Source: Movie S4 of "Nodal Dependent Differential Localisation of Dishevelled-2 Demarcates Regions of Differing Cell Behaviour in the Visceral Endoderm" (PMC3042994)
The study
The authors use time-lapse microscopy, 3D reconstructions of protein staining and mutant mice to study the anterior visceral endoderm (AVE), a group of cells that migrates within the visceral endoderm (VE), the single-layered epithelium covering the early mouse embryo.

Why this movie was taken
It is part of the basic description of VE cell behaviour in cultured, pre-gastrulation Hex-GFP transgenic embryos with no other mutation or treatment. Anterior faces the viewer. Left panel: DIC (grey, showing apical cell borders) with Hex-GFP (green, marking AVE cells). Right panel: the same embryo without the GFP channel, with selected cells manually outlined and coloured: AVE cells and any traced projections green, non-AVE cells of the VE overlying the epiblast (Epi-VE) magenta, and cells of the VE overlying the extra-embryonic ectoderm (ExE-VE) blue. The colours on the right are annotations, not fluorescence. Confocal microscope, five focal planes per time-point, one time-point every 15 min; the printed clock ends at 3h:45m. Scale bar 50 µm. The first frame is a text card; the last adds tracks of the marked cells.

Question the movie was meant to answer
How do the marked cells in each region of the VE behave, in position, shape and contacts, during this period?

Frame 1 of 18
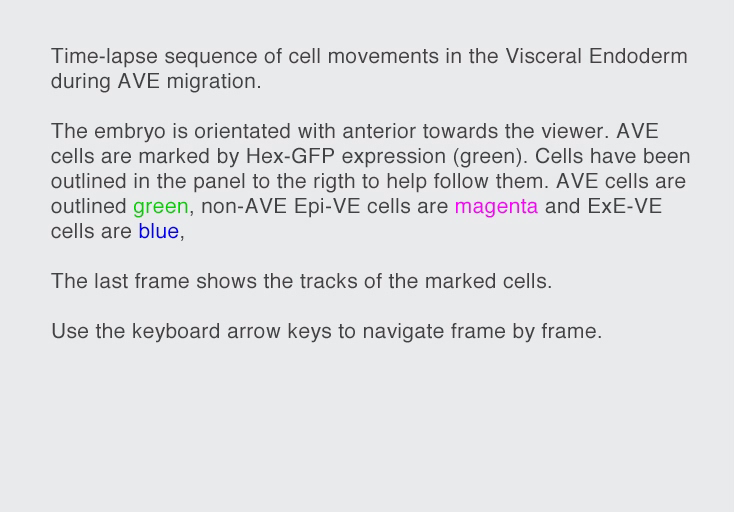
The visceral endoderm (VE) is a single-layered epithelium wrapping the pre-gastrulation mouse embryo, with its apical faces outward. Its distal part covers the epiblast (Epi-VE) and its proximal part covers the extra-embryonic ectoderm (ExE-VE). From other work, AVE cells arise at the distal tip around day 5.5 and move proximally along the future anterior side within a few hours, generally stopping near the epiblast–ExE boundary. They secrete Nodal and Wnt antagonists such as Cer1, Lefty1 and Dkk1, which protect the underlying epiblast from posteriorising signals, so their position helps set the head–tail axis. They are known to extend basal projections in the direction of travel.

The mechanical puzzle is that these cells must advance through a sheet that has to stay sealed. Neighbours could be pushed ahead, flow around them, or exchange junctions to let them through, and ExE-VE might respond differently from Epi-VE. Following apical outlines in all three populations, with Hex-GFP identifying the AVE, can separate these possibilities.

No embryo is visible yet: the opening card says only that the sequence covers AVE migration, viewed from the anterior. How far the AVE has already travelled must await the first image.

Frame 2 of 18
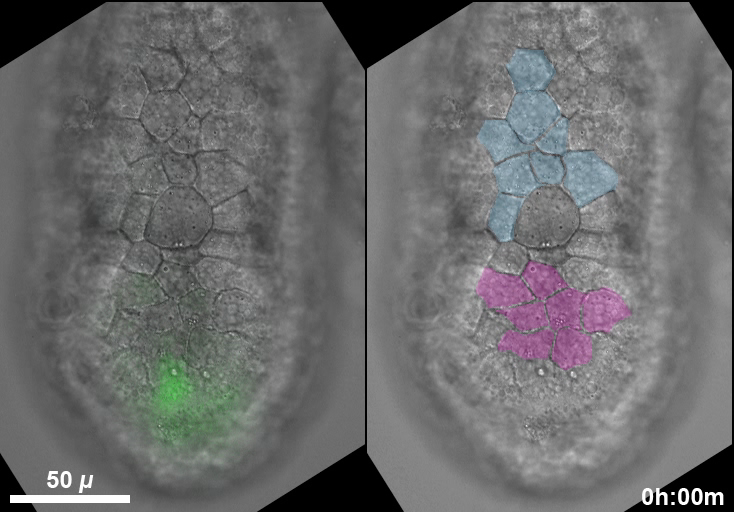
At the start of imaging, the AVE is still near the distal tip. The strongest Hex-GFP sits there, with its proximal edge just below the lowest marked Epi-VE cells, so most of the anterior Epi-VE still lies between the AVE and the ExE-VE. Weaker, diffuse signal further proximally could be low Hex expression or out-of-focus light. No AVE cell is outlined yet, probably because the apical borders on the curved tip are hard to resolve.

The seven marked Epi-VE cells and eight marked ExE-VE cells form closely joined polygons with no gaps, as expected of a sealed epithelium. Their shared junctions give a baseline: later neighbour exchange would show as borders lost or gained, whereas simple pushing would preserve contacts.

Between the two groups lies an unmarked cell nearly 30 µm wide, with a smooth, rounded outline. It may be rounding for mitosis, but one time-point cannot show that.

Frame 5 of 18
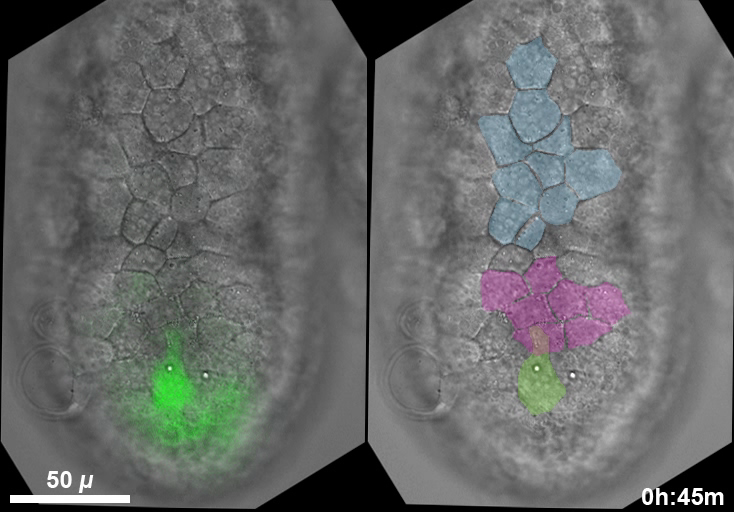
A leading AVE cell is reaching into the Epi-VE ahead of it before its body advances. Its Hex-GFP-positive projection, first distinct at 0h:15m, becomes a slender process about 10 µm long, while the cell body stays almost in place. The process overlaps the apical outlines of the lowest Epi-VE cells without opening a gap between them, so it probably runs beneath their apices, consistent with known basal projections. It may be finding traction, probably through actin-driven protrusion.

The marked Epi-VE cells are already reshaping: the two most distal ones shift slightly proximally, and the right-hand one gains a clearer border with its lateral neighbour. This hints at junctional remodelling, but is too small to establish neighbour exchange.

The rounded cell was indeed in mitosis: it divides between 0h:15m and 0h:30m. By 0h:45m its two daughters, now marked as ExE-VE, fit into the sheet, and an adjacent cell has spread into part of the vacated space. The other ExE-VE cells largely keep their contacts.

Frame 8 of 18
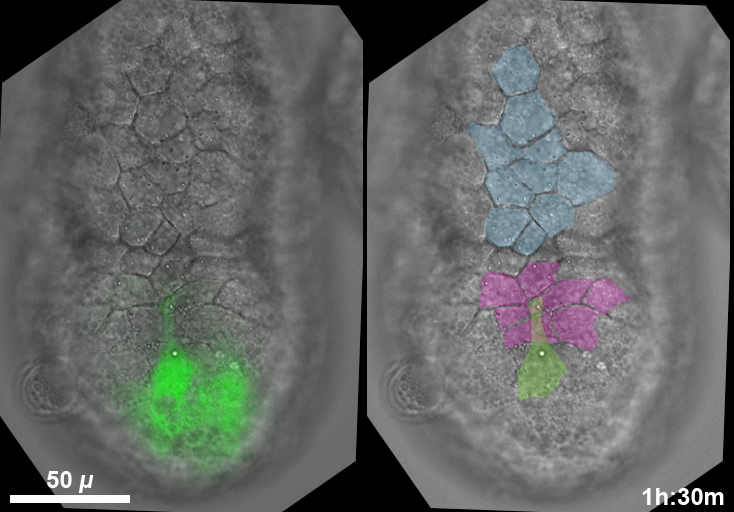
The leading AVE cell is now probing well ahead of its body, as a migrating cell does when it explores and grips its substrate before moving. Its projection shortens slightly by 1h:00m, recovers to about 10 µm by 1h:15m, then nearly doubles to about 20 µm by 1h:30m, while the body tapers toward its base and advances only a few micrometres. Such uneven extension suggests cycles of actin-driven protrusion and retraction. The process now spans more than one Epi-VE cell and crosses beneath their still-visible apical borders, strengthening the case for a basal or subapical route that leaves the seal intact.

The Epi-VE cells ahead of it deform unevenly. The two in the second row thin from about 12–15 µm to 7–9 µm proximodistally, while the most distal ones keep or gain depth and their distal edge hardly moves. Flattening therefore begins about a cell ahead of the leader's body, where its process reaches. Contacts near the midline shift only slightly; neighbour exchange is not resolved. By contrast, all ten marked ExE-VE cells keep their overall arrangement, and the daughter still rounded at 0h:45m respreads into a polygon, completing its return to the sheet. The stronger Hex-GFP beside the leader may partly reflect focus, so it does not establish that other AVE cells have advanced.

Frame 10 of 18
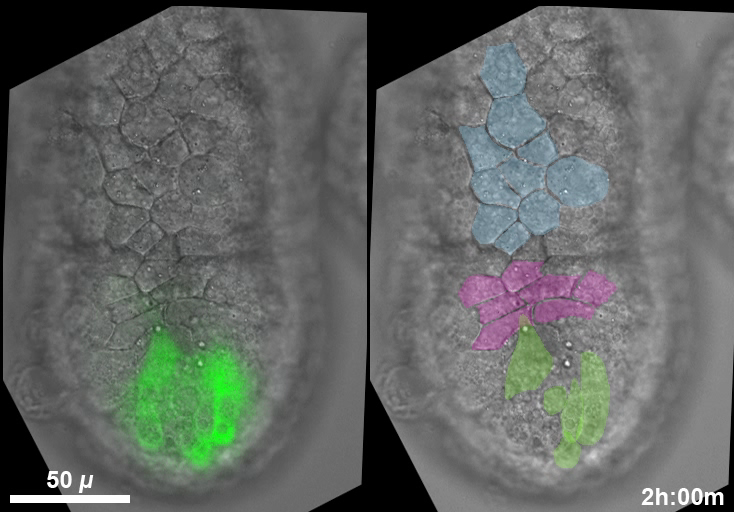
The leading AVE cell has shifted from probing to moving its front forward. Its roughly 20 µm projection shortens by 1h:45m and is only a small point by 2h:00m, while the front of the body advances several micrometres and its rear barely moves. The projection is thus consumed from both ends: the tip withdraws and the body moves into the base. Traction on that process, with actomyosin contraction, could draw the front forward, but neither is shown here.

The Epi-VE makes room by deforming. One distal cell flattens to about 10 µm and widens sideways; its neighbour is drawn out obliquely along the leader's flank, with the leader's tip beneath its narrow medial end. The two still share a border, so the leader has not parted them. That medial end also keeps a short contact, about 3 µm, with the cell above the flattened one. The proximal edge of the Epi-VE hardly moves, so the cells appear squeezed rather than pushed into the ExE-VE; a contact this short could soon be lost, but no exchange is seen yet.

More AVE cells are now resolved, some elongated proximodistally. The ExE-VE largely keeps its arrangement, while one large lateral cell rounds up, possibly for mitosis.

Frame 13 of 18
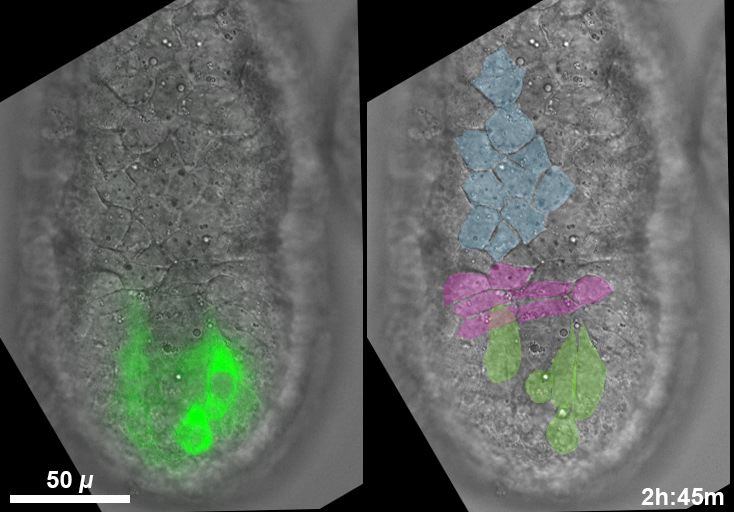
The AVE is now advancing as a group. Of the lateral pair, the inner cell makes the largest gain: its front moves about 20 µm proximally between 2h:00m and 2h:45m, catching up with the outer cell, whose blunt front tapers to a point. Both carry their rears forward by about 10 µm or more. Having body and rear follow the front indicates real translocation, not just stretching. The original leader gains only a few micrometres, narrows, and again overlaps the distal Epi-VE, with faint Hex-GFP reaching under the second row, probably beneath its apices.

The Epi-VE takes up this advance by compressing. All seven marked cells remain, but the central ones become strips under 10 µm tall and about 25 µm wide, while the edge facing the ExE-VE stays almost fixed. Crowding against a boundary that does not yield would explain this, though active shape change is possible. A short border between two central cells just ahead of the leader shrinks almost to a point from 2h:30m. This may be the first half of a neighbour exchange, but no new contact is resolved yet.

The rounded lateral ExE-VE cell was in mitosis: two daughters appear by 2h:15m and flatten into the sheet, though only one seems still marked at 2h:45m. The other ExE-VE cells stay polygonal and largely keep their places.

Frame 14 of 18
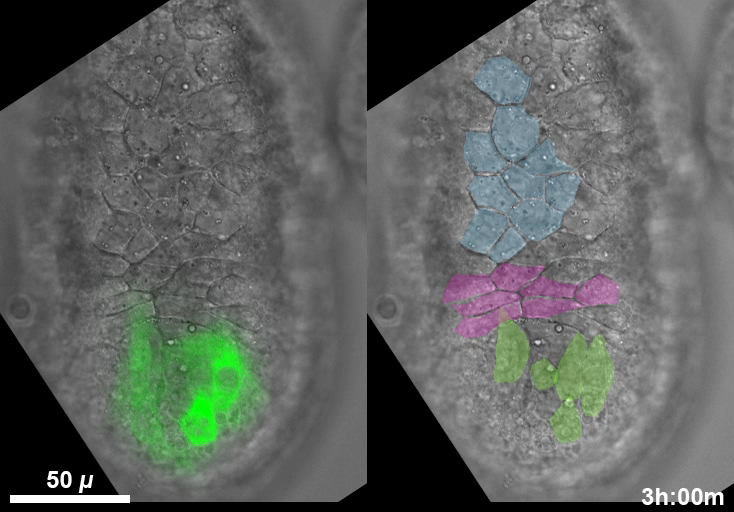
The AVE now closes up from behind rather than pushing its front further. Two smaller AVE cells at the rear move about 5 µm proximally, and the most distal one loses its rounded outline for an angular one. Ahead of them, the lateral pair draw back their sharp tips by a few micrometres and become blunter, while their rears edge forward, so the cells shorten. The leader's broad overlap with the distal Epi-VE narrows to a small point, and its rear stays put. This fits a cycle of extension followed by withdrawal and contraction, probably actomyosin-driven, although focus on the curved tip could alter the traced outlines.

With the front pausing, the central Epi-VE strips deepen slightly, perhaps as compression eases, but stay wide. Their junctions are clearer here: four of them meet almost at one point just ahead of the leader. Such a four-way junction is the intermediate expected of neighbour exchange, but it could also open back to the old contact, so it does not yet show an exchange. The ExE-VE keeps its polygonal arrangement, and the Epi-VE's proximal edge still barely moves.

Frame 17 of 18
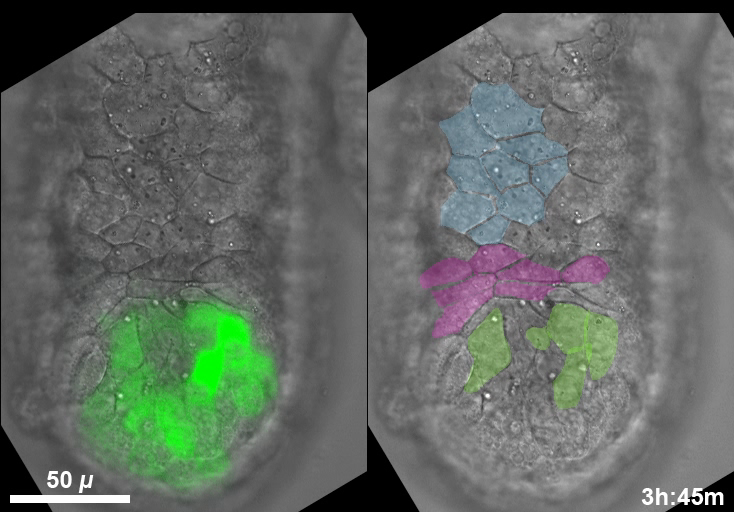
The AVE now continues moving as a group while its original leader falls back. The leader's projection dwindles: weak Hex-GFP still overlaps the distal Epi-VE at 3h:15m and 3h:30m, when the cell body is already broad and rounded, and the overlap is gone by 3h:45m. The cell is then angular, with a trailing distal corner and no division seen, so this looks like withdrawal and repolarisation rather than mitosis. A thin unmarked apex now separates its front from the marked Epi-VE. Measured against the Epi-VE, its front retreats several micrometres, while the AVE cells on the other side and the one behind them advance about 5 µm. Leadership may therefore pass between cells. The additional Hex-GFP-positive cells near the tip probably reflect a change of focus or embryo tilt.

The Epi-VE increasingly arches over the advancing group, its central cells still flattened and the most distal one stretching obliquely down the AVE's flank. Two cells that met at the four-way point are now apart, and the other two share a new border of about 4–5 µm. This is best read as a neighbour exchange within the Epi-VE, although the contact is short and seen clearly only at 3h:45m. The Epi-VE's proximal edge stays beside the same ExE-VE cells, which largely keep their arrangement; the most proximal one is no longer marked.

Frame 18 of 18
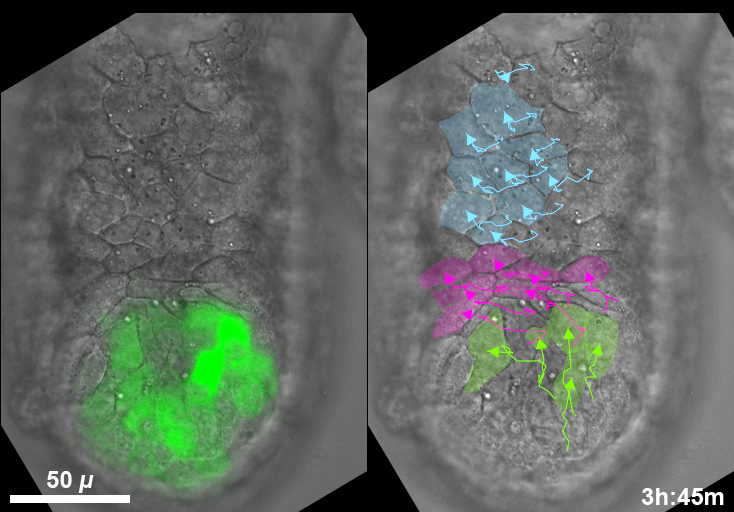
The system has not advanced: the clock still reads 3h:45m, and the added tracks summarise the whole period. Four of the five AVE cells travel proximally by roughly 23 to 37 µm; the original leader gains only about 12 µm proximally and shifts about 20 µm sideways. The ExE-VE cells instead trace nearly parallel sideways paths of about 10 to 20 µm with little proximal gain. Such shared motion probably reflects slight embryo rotation or drift, so it is their relative arrangement that stays stable; the earlier note that they kept their places should be read that way. Much of the leader's sideways path is probably this same drift.

The Epi-VE cells closest to the AVE travel furthest, up to about 30 µm, and the two most distal diverge, one gaining more proximally and the other more laterally. Those beside the ExE-VE largely share its drift. This gradient supports the AVE displacing and compressing Epi-VE against a cohesive ExE-VE. The divergence of centres comes at least partly from both cells lengthening, because they still share a border. Evidence for neighbour exchange therefore rests on the contacts themselves, not on these tracks, which also cannot show what restrains the boundary.

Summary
The AVE migrates through the VE, an epithelium that stays sealed. At 0h:00m it lies near the distal tip. From 0h:15m a leading cell sends a projection proximally, reaching about 20 µm by 1h:30m. It overlaps Epi-VE apical outlines without opening gaps, so probably runs beneath them. By 2h:00m the projection has shortened and the cell front has advanced. Other AVE cells then move as a group, pause near 3h:00m, and resume by 3h:45m. Four of the five tracks run about 23–37 µm proximally; cells first outlined later were followed for less time. The original leader extends again near 2h:45m, then retracts by 3h:45m and ends mainly displaced sideways, partly through shared drift.

Epi-VE cells ahead flatten into wide strips and are deflected, while their edge facing the ExE-VE barely moves proximally until a small shift shared with the ExE-VE at the end. ExE-VE cells remain polygonal and largely keep their neighbours, absorbing two divisions (0h:15m–0h:30m and 2h:00m–2h:15m). This fits AVE traction against a cohesive ExE-VE, but no forces were measured.

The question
Largely answered. Position is clear: AVE cells advance, Epi-VE cells near them are displaced most, and ExE-VE cells mainly share a sideways drift (frame 18). Shape is also clear: AVE cells extend and retract (frames 3–10, 13–17), Epi-VE cells flatten progressively (frames 8–17), and ExE-VE cells change little except during division.

Contacts differ by region. ExE-VE neighbours are largely stable. In the Epi-VE most marked contacts persist, and the two most distal marked cells still touch at 3h:45m. One exchange can be followed among four central cells just ahead of the leader. Two of them share a border of about 4–6 µm early on; it shortens to about 3 µm by 2h:00m and almost to a point by 2h:30m–3h:00m; by 3h:45m they are apart and the other pair share a new border of about 4–5 µm. Confidence is moderate, because the new border is short and clear only in the last time-point. Neighbour exchange in the Epi-VE, with few rearrangements in the ExE-VE, is reported in related work (PMC3274502, PMC4216468), and AVE cells also exchange neighbours (PMC2914637). Contacts among the AVE cells themselves are not resolved well enough here to judge.

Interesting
1. Leadership may pass between AVE cells. The first leader withdraws its projection by 3h:45m while cells on the other side advance. Leading could be a temporary state rather than a fixed identity. Confidence is moderate, as tilt and focus affect outlines. Mosaic membrane labelling with light-sheet imaging, or ablation of the leader, would test it.

2. Epi-VE flattening is directional, across the path of migration, and strongest between the AVE and the ExE-VE. It is already visible in the second row at 1h:30m, when only the leader's projection, not its body, has reached that far. This could be passive compression or active junctional contraction. Confidence in the shape change is high, in the cause low. Laser cuts of junctions, with live myosin and volume measurements, would separate these.

3. Two cells in or beside the ExE-VE rounded, divided and reinserted without lasting disruption of the local arrangement, whereas no division was seen in marked AVE or Epi-VE cells. With two events this cannot show a regional difference: elsewhere, divisions in the embryonic VE are reported to be coordinated with AVE migration and needed for it (PMC6553843), while AVE cells themselves divide rarely (PMC2914637). Division might instead relieve local tension. Confidence is low. Counting mitoses with a nuclear reporter across many embryos, and blocking division briefly, would test it.

